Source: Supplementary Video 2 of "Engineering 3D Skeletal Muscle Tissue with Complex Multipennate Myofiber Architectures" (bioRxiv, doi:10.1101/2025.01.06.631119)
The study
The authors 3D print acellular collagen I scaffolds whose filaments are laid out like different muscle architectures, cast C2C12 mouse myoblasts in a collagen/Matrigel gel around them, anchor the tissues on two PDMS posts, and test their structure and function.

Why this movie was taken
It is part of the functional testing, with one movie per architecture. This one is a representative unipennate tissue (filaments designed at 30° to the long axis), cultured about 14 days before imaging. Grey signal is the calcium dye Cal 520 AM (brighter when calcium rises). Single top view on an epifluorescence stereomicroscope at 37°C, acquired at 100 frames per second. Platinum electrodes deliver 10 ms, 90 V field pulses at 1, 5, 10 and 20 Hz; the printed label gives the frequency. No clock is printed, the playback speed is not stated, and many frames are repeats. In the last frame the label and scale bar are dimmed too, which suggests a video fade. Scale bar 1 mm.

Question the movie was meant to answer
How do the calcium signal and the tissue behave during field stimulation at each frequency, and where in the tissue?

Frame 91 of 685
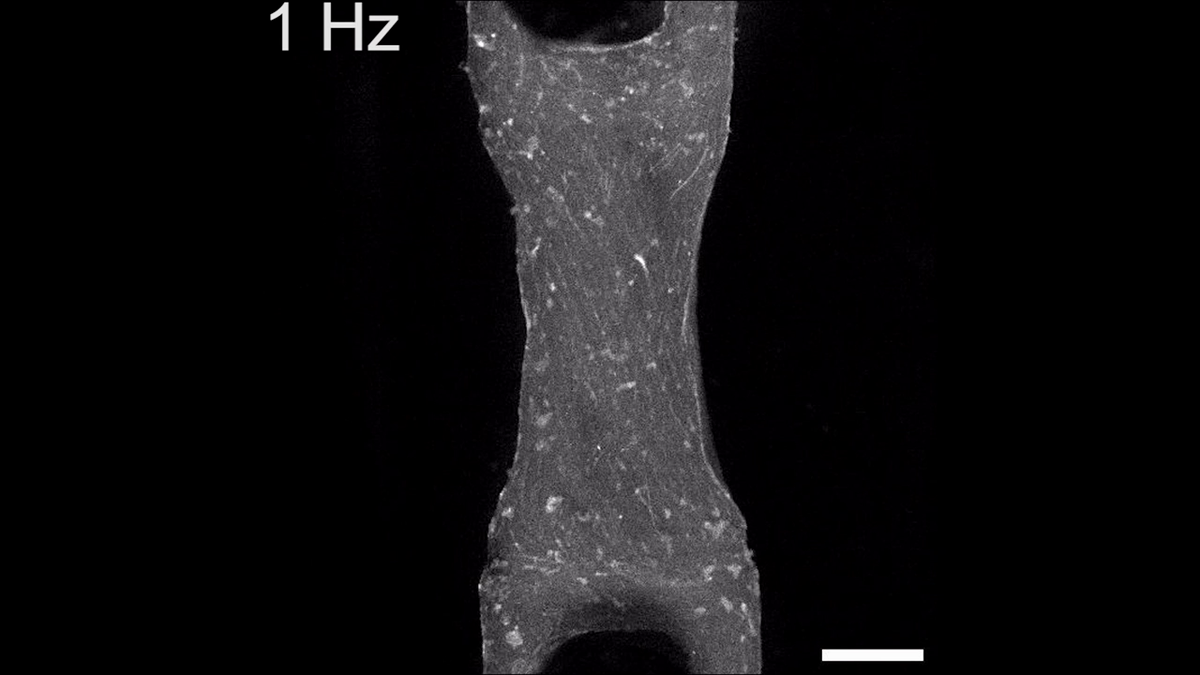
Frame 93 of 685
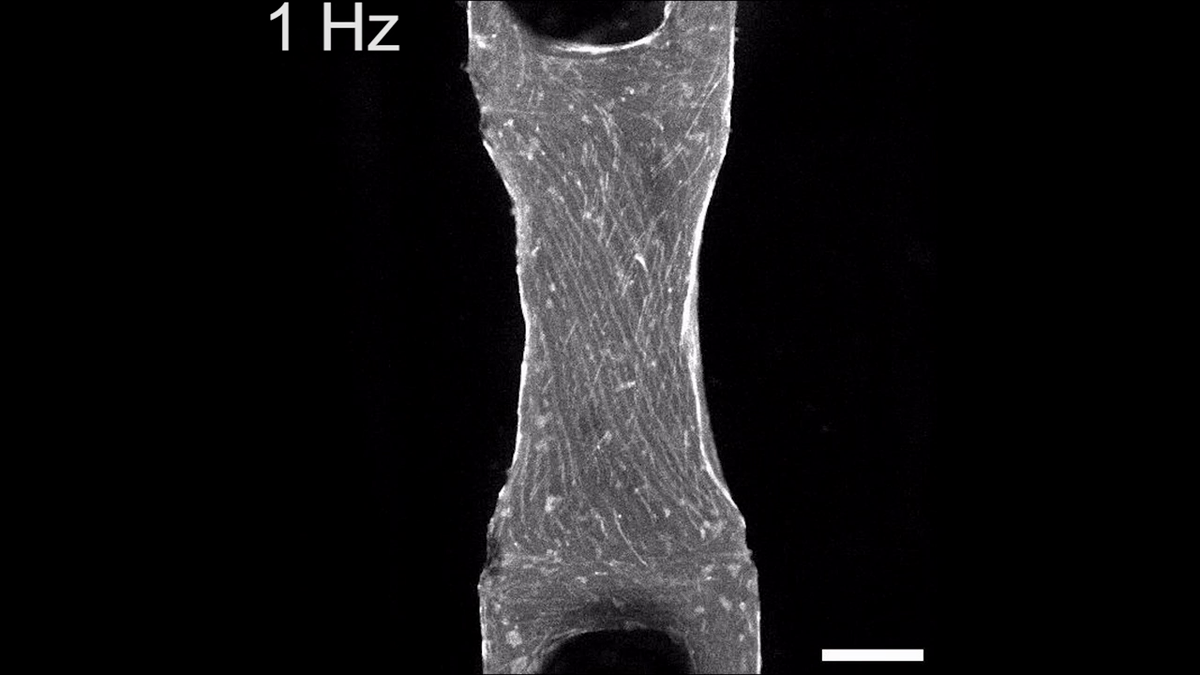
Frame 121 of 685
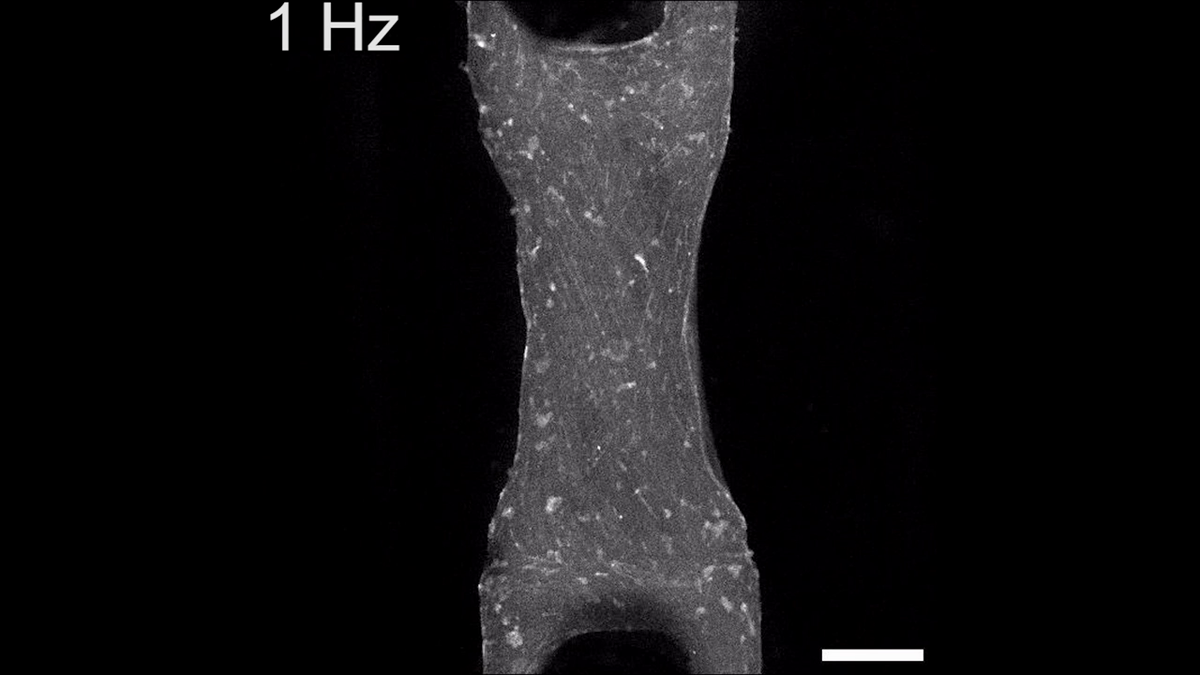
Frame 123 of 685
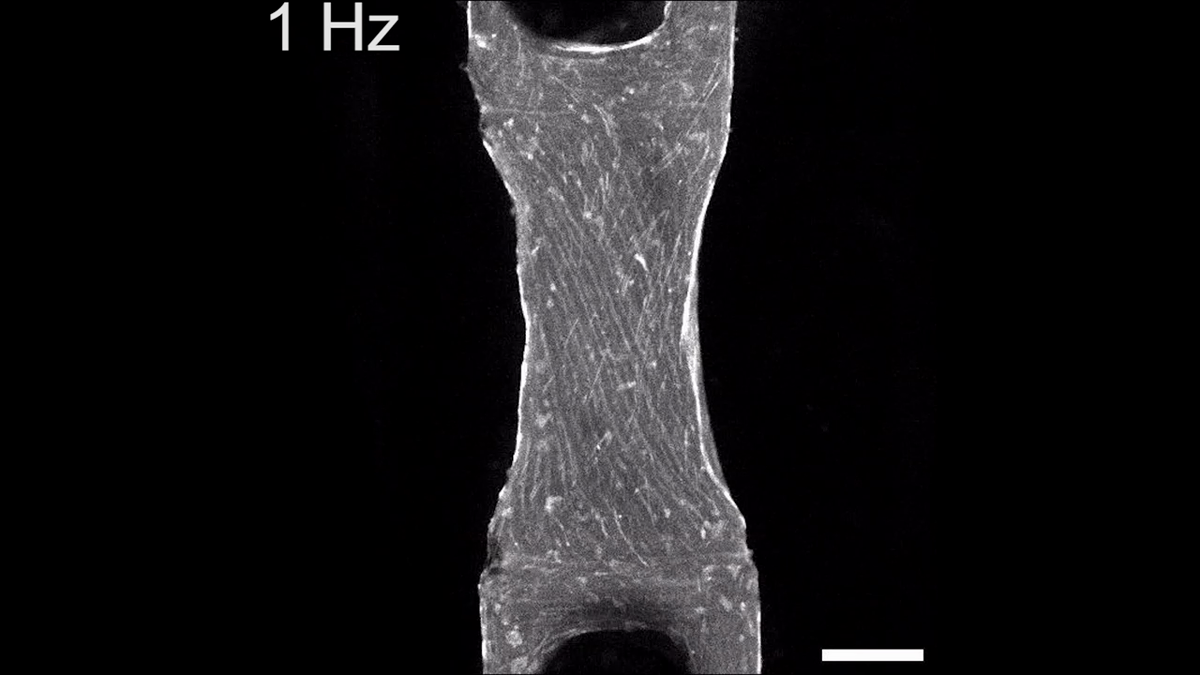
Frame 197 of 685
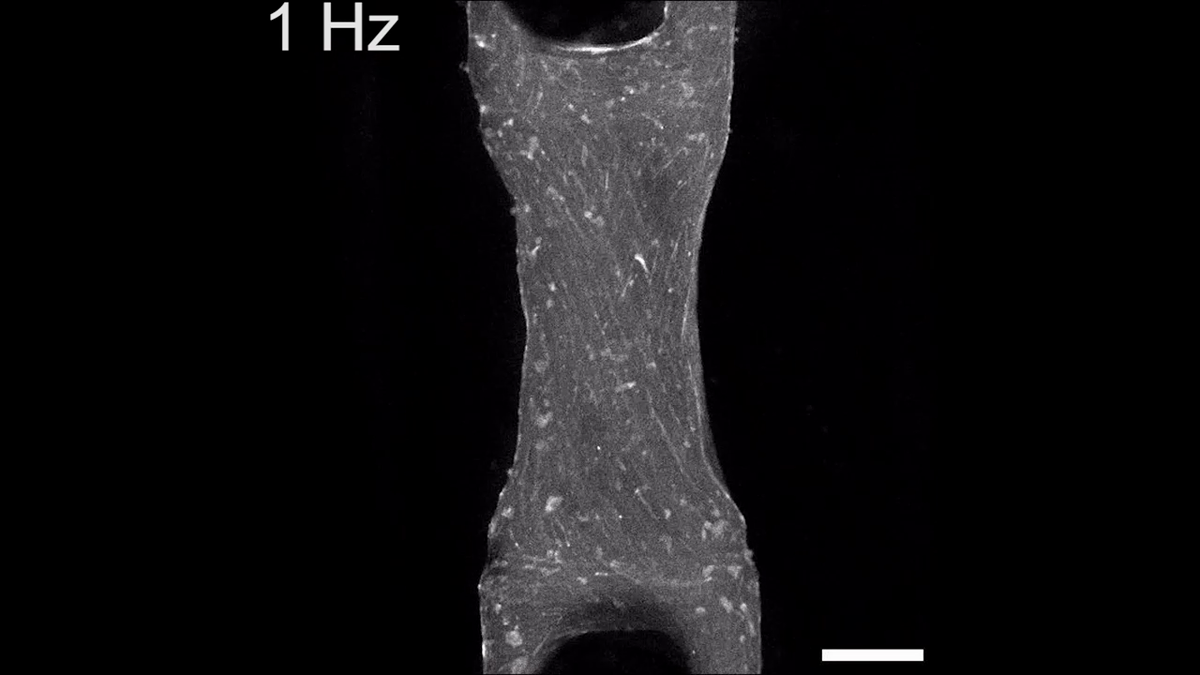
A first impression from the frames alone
Field pulses may reset an intrinsic fast rhythm in the edge bundle, producing the fixed-delay second rise. Seen: before the first pulse the edge bundle fires alone twice, about six frames apart. After each 1 Hz response a smaller rise follows about eight frames later (101, 131, 161, 191, weakly 223). After the first response, the bundle also fired alone twice more at about its pre-pulse spacing. Inference: the notes treat the spontaneous flashes and the after-rise as two phenomena. Their similar intervals suggest one oscillator near 4-5 Hz at real-time playback, phase-reset by the pulse and recruiting extra fibres just after it. A plain afterdischarge from the long 10 ms pulse, or slow repolarisation, remains possible. The interval is also close to the 200 ms of the 5 Hz train, so an intrinsic rhythm could interact with that pacing.

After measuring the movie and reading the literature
One pulse triggers a short muscle calcium burst
In this lab-grown muscle each once-a-second electric pulse is followed by one to three smaller calcium flashes roughly a fifth to a quarter of a second apart, and the flashes taken to be spontaneous before the first visible pulse look like the tail of the same burst after an earlier pulse cut from the video.

The reader saw the right-edge bundle flash twice before the first visible 1 Hz pulse, then at a fixed delay after each pulse, and proposed one intrinsic rhythm reset by the pulse. The flashes are real: 83 and 89, then 101, 107 and 113 after the response at 93, and similarly later, 8-21 grey levels above their neighbours against -4 to +2 in quiet frames. A first after-event follows 5 of 5 visible pulses; a second appears in 4 of 4 full cycles and a third in 3 of 4. Onsets are about 255, 450 and 630 ms after the pulse. Recruitment shrinks: the first event includes waist fibres and the upper left edge, the third essentially the right edge alone.

What is untested comes first: no voltage, drug or pulse-timing experiment is available, and 1 Hz is nearly a multiple of this rhythm. A free-running comb allowed to fall silent late in each cycle fits only moderately worse than a pulse-locked burst (BIC 202 against 179).

The main support for a pre-existing clock, flashing before any pulse, does fail. Two more flashes, at 71 and 77, lie in the fade-in. The tissue is still relaxing at 67-71, displaced 0.36-0.66 px against a quiet-frame spread of 0.05 px that dimming does not increase. Frames 71 and 77 carry the waist-fibre pattern of genuine first and second after-events, above all 11 quiet frames. A pulse at about frame 61.6 was very probably trimmed off, and the "spontaneous" flashes are its burst. Against this, the flash at 89 would be a fourth event, seen in none of the four full cycles.

The simplest account is afterdischarge: some fibres re-fire after one 10 ms, 90 V pulse, then stop. The mechanism is inferred. Among the other tissues, one each, the parallel and convergent show delayed rises after 4 of 4 pulses, the multipennate clearly after 2 of 4, the bipennate after 0 of 4. The convergent tissue is flat before its first pulse, so no prior rhythm is needed there. One edge flash at 241, before the first tissue-wide 5 Hz response, stays unexplained and keeps a latent rhythm possible.

The paper plots the main effect: Fig. S1E has second and third peaks at matching times and heights, S1D second peaks, Fig. 5J a force shoulder. The passages read do not discuss them and mention spontaneous myotube activity. Persistent contraction after stimulation is known in chloride-channel-blocked muscle. What remains is edge localisation, shrinking recruitment, and a warning that this clip's start is not a rest period.

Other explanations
1) Intrinsic rhythm near 5 Hz, started or reset by pulses (about 15-18%). For: steady 6-frame interval; the 241 flash with a flat left edge, 6 frames before the first tissue-wide 5 Hz response. Against: that flash is single and sits one 5 Hz interval early, so a weakly recruiting pulse is possible; late cycle is quiet in 4 of 4; no edge flash before the 10 and 20 Hz trains; first delay (7.7) exceeds the repeat interval (about 6). Not excluded. 2) Rhythm unaffected in timing by pulses (about 4%). An ungated comb is much worse (BIC 268 vs 186), but that comparison was unfair to it. With equal parameter numbers, and the comb allowed to fall silent late in each cycle, the gap shrinks to 202 vs 179; best comb interval 6.09 frames, almost exactly one fifth of the pulse period, so 1 Hz pacing is a poor test. 3) Mechanical recoil or focus (about 3%): a small second shortening accompanies the first event in 3 of 5 cycles sampled well enough (for example 0.24 to 0.38 px); it may be contraction caused by the event. The third event is confined to one edge with little or no motion. 4) Codec, flicker, aliasing (about 1%): quiet frames are flat and the authors' plotted trace shows the peaks. 5) Stimulator or electrode second stimulus (about 3%): delays differ among tissues and few fibres join. Long 10 ms pulse, low chloride conductance and stretch cannot be separated as causes.

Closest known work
Nearest: the source preprint 10.1101/2025.01.06.631119 (opened), which plots the same after-peaks in Fig. S1D-E without remark in the passages read. Left as new: edge localisation, shrinking recruitment, and the trimmed pulse. Other papers: PMC11461784 and PMC7719791 (opened in part): contraction or slowed relaxation persisting after stimulation in chloride-channel-blocked muscle; same broad class, but adult muscle, drug-induced and longer. PMC10640616 (opened in part): C2C12 myotubes paced by light or electricity, sorted into six following behaviours; no repeat burst per pulse in the passages read, and it calls C2C12 spontaneous activity negligible. PMC4650824 (opened in part): action potentials phase-locked to 20 ms flashes; no afterdischarge in the passages read. PMC5593883 (opened in part): optogenetic calcium transients; no repeat events in the passages read. PMC3534077 (not opened, abstract seen): C2C12 calcium response to 1 Hz, 3 ms pulses. Nine title-and-abstract searches found nothing on phase reset of a skeletal myotube rhythm.

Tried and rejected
Ungated comb (rejected) and fair gated comb (disfavoured, not excluded). Motion as cause of all events (rejected). Aliasing (rejected). Movie 4 as a reset test: its flashes at 79 and 87 also fit +16 and +24 after a trimmed pulse, so it cannot decide. Motion in movies 1 and 4 was too noisy to date a hidden pulse. The dimming control was applied to decoded frames, so it does not copy re-encoding losses. Fade correction at the 5 Hz start had large offsets, so the size of the 241 flash is approximate. Even-numbered frames could not be retrieved.

